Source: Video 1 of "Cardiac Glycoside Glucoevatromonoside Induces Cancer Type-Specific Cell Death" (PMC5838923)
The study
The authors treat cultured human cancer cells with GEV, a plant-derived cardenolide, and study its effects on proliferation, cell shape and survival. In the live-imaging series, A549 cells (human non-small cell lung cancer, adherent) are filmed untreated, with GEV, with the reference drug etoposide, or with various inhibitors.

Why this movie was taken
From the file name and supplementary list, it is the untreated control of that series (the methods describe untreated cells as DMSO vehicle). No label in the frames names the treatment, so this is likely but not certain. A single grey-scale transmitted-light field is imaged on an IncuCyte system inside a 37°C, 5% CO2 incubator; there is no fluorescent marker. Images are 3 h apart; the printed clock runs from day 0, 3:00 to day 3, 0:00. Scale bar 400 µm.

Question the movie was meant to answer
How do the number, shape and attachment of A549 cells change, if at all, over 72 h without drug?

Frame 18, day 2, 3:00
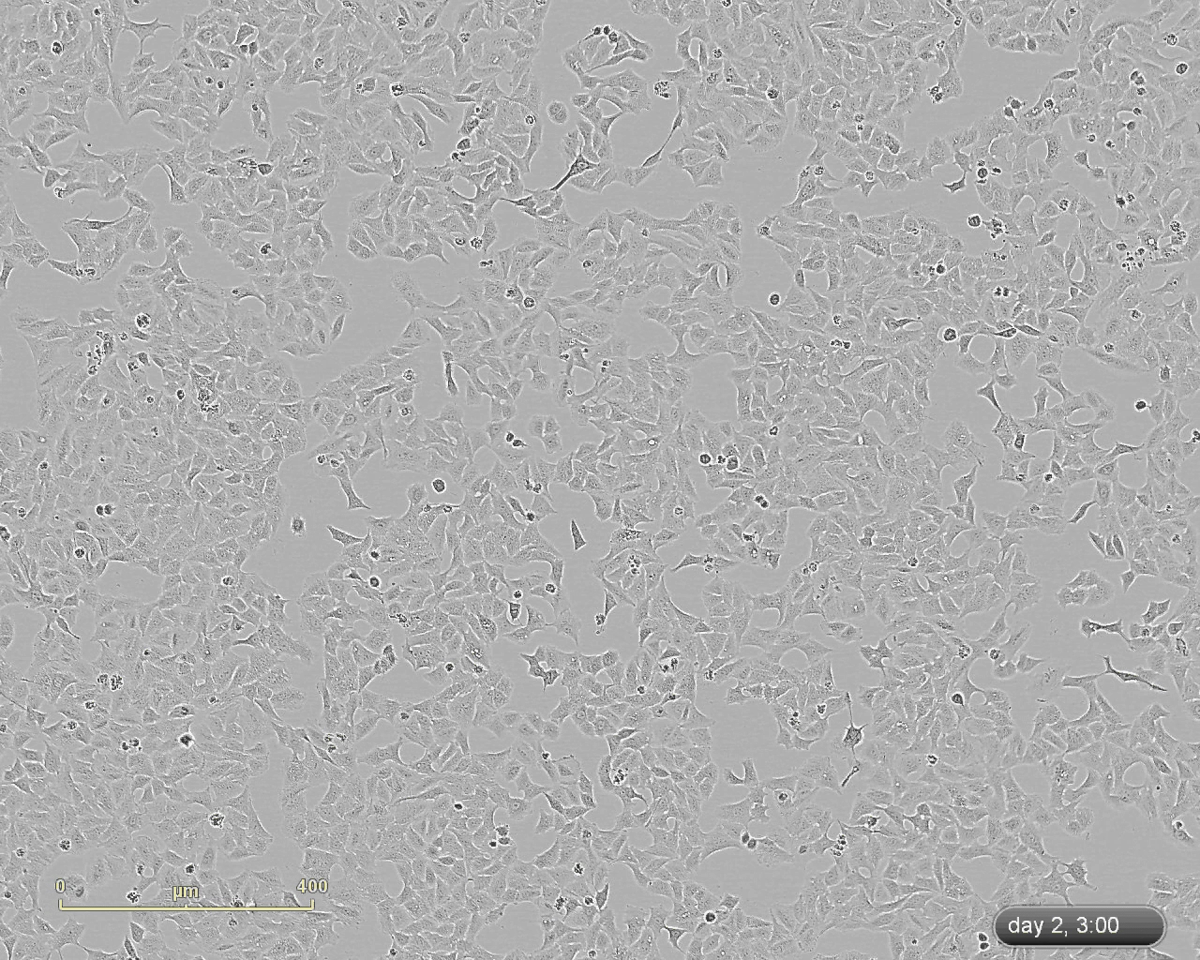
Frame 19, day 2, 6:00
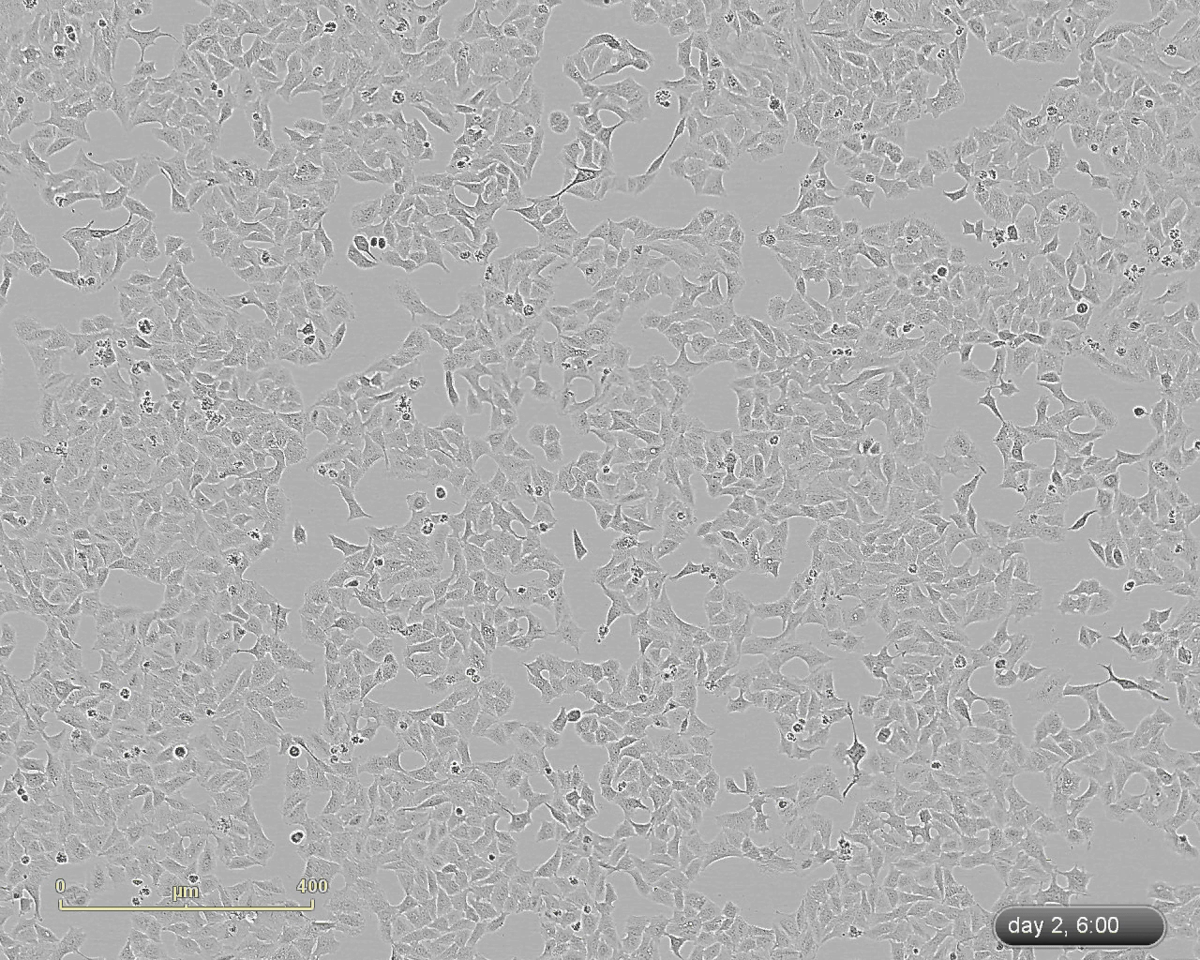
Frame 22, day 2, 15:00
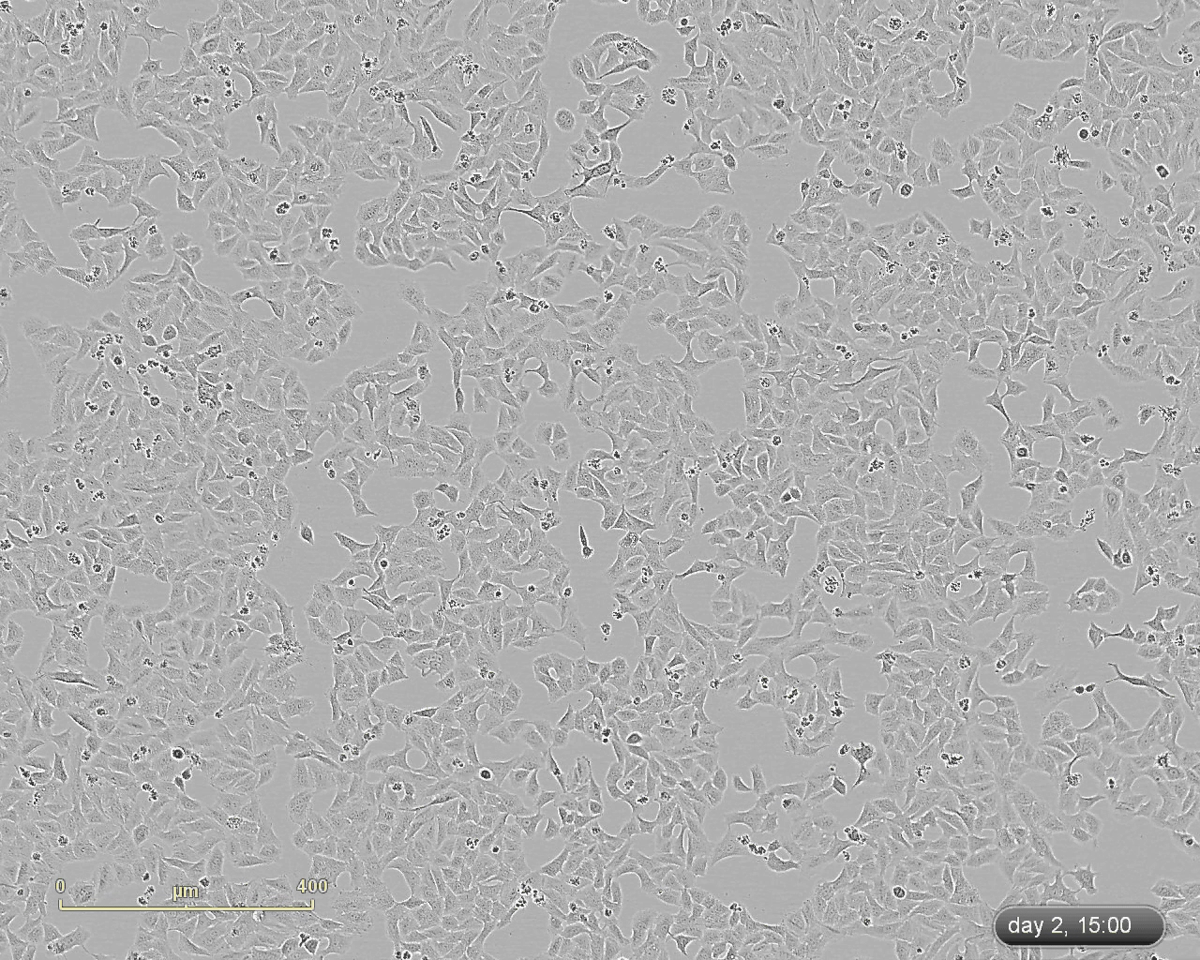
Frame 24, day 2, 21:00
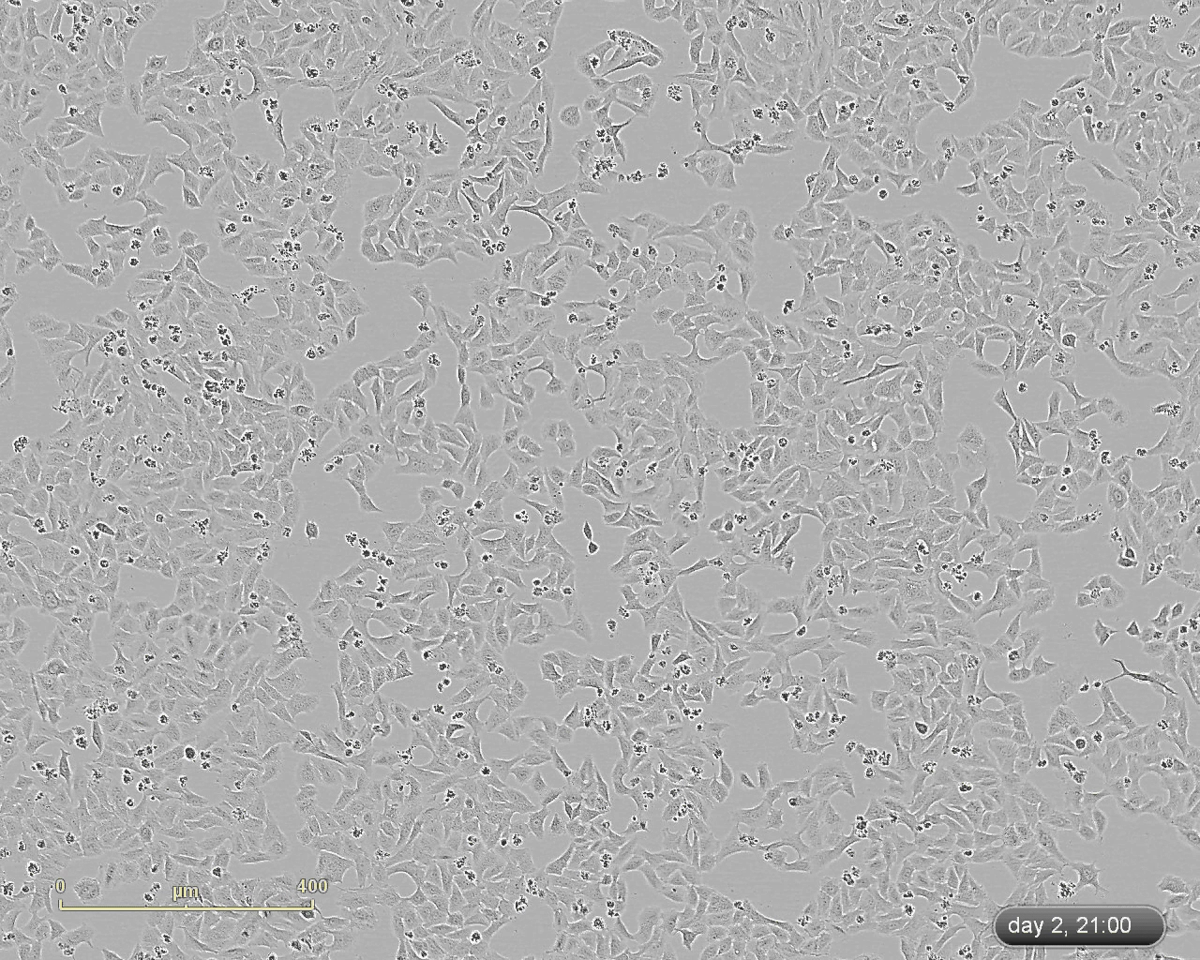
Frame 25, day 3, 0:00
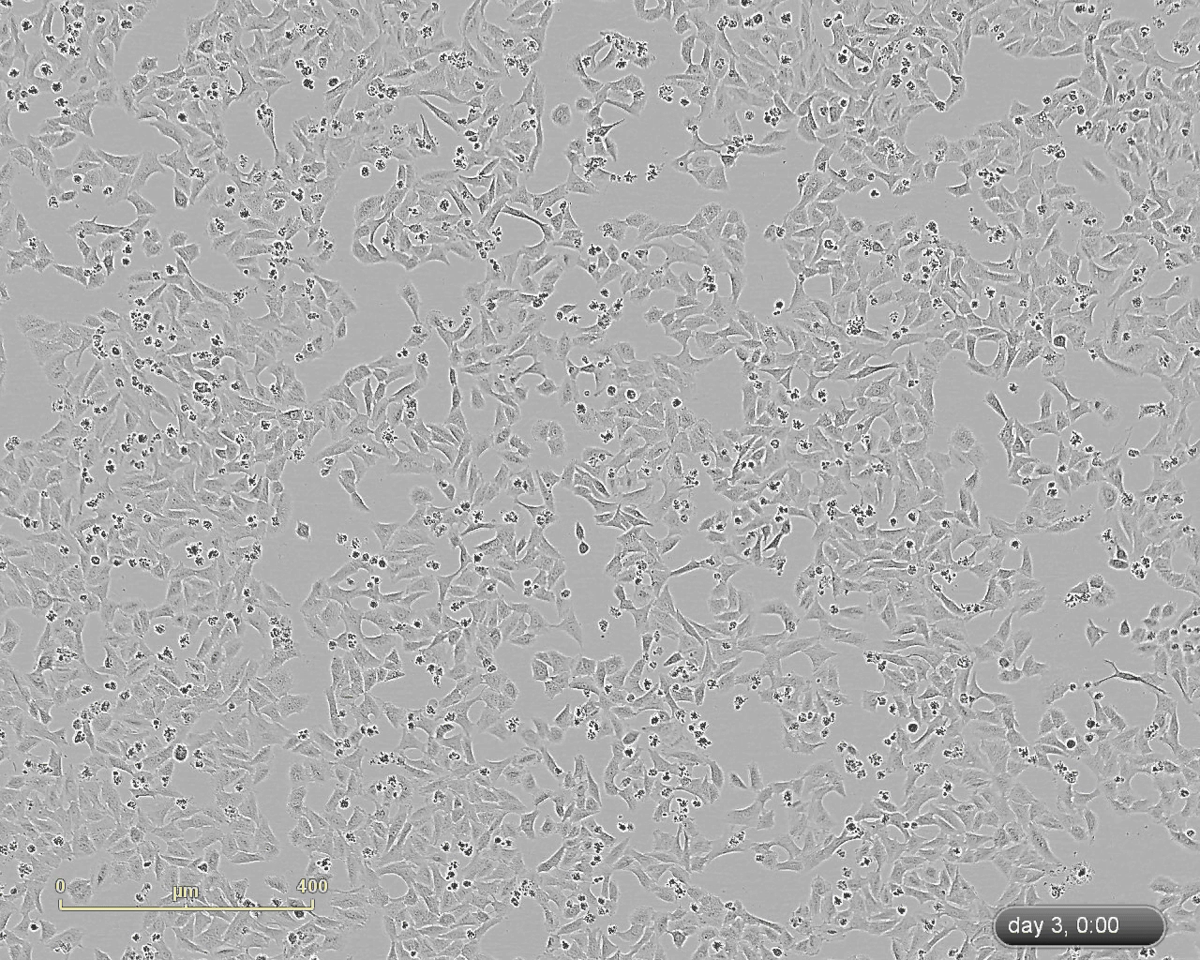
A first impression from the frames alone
Late, field-wide wave of cell fragmentation in a presumed untreated control. Frames: for two days the islands thicken with only scattered losses. From about day 2, 15:00, compact granular clusters multiply across the field until day 3, 0:00, and the shrinkage of bare ground reverses. Established: healthy subconfluent A549 would be expected to keep growing towards confluence. Inference: a shared factor such as exhausted or acidified medium, vehicle or evaporation crosses a threshold, with cells responding at different times. This background death would be mixed into any 72 h drug readout in the series. The notes report similar late clusters with zVAD alone, so classical caspase death cannot be assumed.

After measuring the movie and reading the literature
Untreated cancer cells die late, hidden by confluence
In the one film labelled as the untreated control, lung cancer cells grow for about two and a half days and then many break up across the whole field in the last 12-15 hours, as happens in three inhibitor-only films of the series, while the coverage measure used in the paper hardly changes.

The cause of this death cannot be tested here: there is no dye, pH, metabolite or osmolality reading, no refreshed well and no second untreated well. What can be tested is whether it happens, and it does, in the one untreated film.

A549 cells spread and multiply until about 60 h, when cover reaches 85.5%. Over the last 12-15 h many flat cells turn into granular, multi-lobed clusters that stay in place. Counted as contrast peaks these bodies go from 243 at 48 h to 346 at 60 h and 777 at 72 h, rising at 4 of 4 thresholds (2.3 to 5.4-fold). New bodies per 3 h go from 80-98 (48-57 h) to 285, though early rounded cells had reached 121. Persistence of about 0.4 early and 0.83 late argues against dividing cells. Living-cell texture is stable to frame 24, and frame 25 may be inflated; without it the count still rises from 243 to 578. Frame 26 repeats frame 25.

'Wave' should mean a rise in time only: 12 of 12 tiles rise together, with mild dependence on density.

The rise appears in 3 of 3 growing inhibitor-only films opened (2.6 to 4.3-fold), with the same sharp timing in 2 of them; the PARP-inhibitor film rises earlier and gradually. In all three, image texture also climbs, so the fold values are less safe than in the control, and none shows a clear fall of total cover. Two cardenolide-type films round up within 12 h and change little late on. I favour a factor shared by unfed growing cultures, with spent or acid medium likeliest: A549 are reported to deplete glutamine by 72 h, and overgrown cancer cultures die from lactic acid. Against it, timing does not follow cover across films. Evaporation and vehicle remain open. Death in the zVAD film does not show caspase independence.

The paper quantifies control death only to 48 h, where it is low, and its stills stop there. Its 72 h curves flatten near 88% and do not reveal the death, because clusters still count as covered area: in this film total cover falls 1.7 points from its peak, while cover without clusters falls 5 to 15.5 points depending on the mask. The first reader's warning therefore holds for 72 h cover readouts, on the evidence of one field. It does not touch the 24-48 h results or the strong early GEV effect. This looks like an ordinary culture limit, measured in a new place.

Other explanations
1. Evaporation, osmolality or incubator fault late in the run (0.15): fits similar timing in wells of differing cover; not testable. 
2. DMSO vehicle (0.08): Methods equate untreated with DMSO; present from time zero, it should not wait 55-60 h unless it adds to another stress; not testable. 
3. File mix-up, the movie being a drug well (0.07): cover of 62 to 85.5% with a plateau near 60 h has the shape of the plotted untreated curve (about 75 to 88%) and not of bafilomycin, which falls after about 30 h. zVAD, NEC-1 and calpain-inhibitor curves also rise, so identity is unproven. 
4. Rounded mitotic cells (0.03): persistence 0.83 and multi-lobed fragments oppose it; they do explain some early counts. 
5. Focus or contrast change (0.03 as the whole effect in the main movie): stable texture to frame 24; it may add to frame 25 and to the three other growing films, where texture rises. 
6. Debris retained at a constant death rate (0.05): the new-body rate rises about 3-fold over 48-57 h; retention still adds to totals. 
7. Death independent of caspases (open): a rise in the film captioned zVAD does not show it, because an inhibitor added once may be spent by 60-72 h (established knowledge), and no caspase reading exists at 72 h.

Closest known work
NEAREST: PMC3249453 (opened): overgrown, unfed HT-p21-9 and HCT116 cultures lose viability in a density- and time-dependent way; lactate peaked on day 3-4, a day before the major loss, and added glucose did not rescue. Same: late death of unfed cultures. Differs: other lines, later days, regrowth readout, no A549 time-lapse. 
PMC10890307 (opened): A549 and A427 depleted 8 mM glutamine after 72 h. Same line and hour; no death imaging in the passages read. 
PMC5477549 (opened): glucose withdrawal kills HeLa and HCT116 by caspase-8-dependent apoptosis with a later necrotic part; other lines and deliberate withdrawal. 
PMC1402310, PMC7303336, PMC6811519 (abstracts only): A549 in hypoxia or lactic acidosis; the last two report adaptation or survival, against acidity alone. 
Left as new: only the timed count in this A549 control film and the demonstration that cover hides it. In 7 searches I found no paper describing it.

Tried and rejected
Simple dark/bright blob counts mixed in cell edges; replaced by local-contrast peaks. Connected-area counts merged neighbouring clusters. Looked for a travelling front: none, 12 of 12 tiles rise. Looked for strong crowding dependence: mild only. Timing ordered by cover across films: not found, which counts against simple consumption. The living-texture control passes in the main movie to frame 24 but not in the three other growing films. The 6 px mask exaggerates loss of living area, so 0 and 3 px are given. Division rate was not measured, as 3 h spacing is too coarse. No absolute death fraction is claimed.

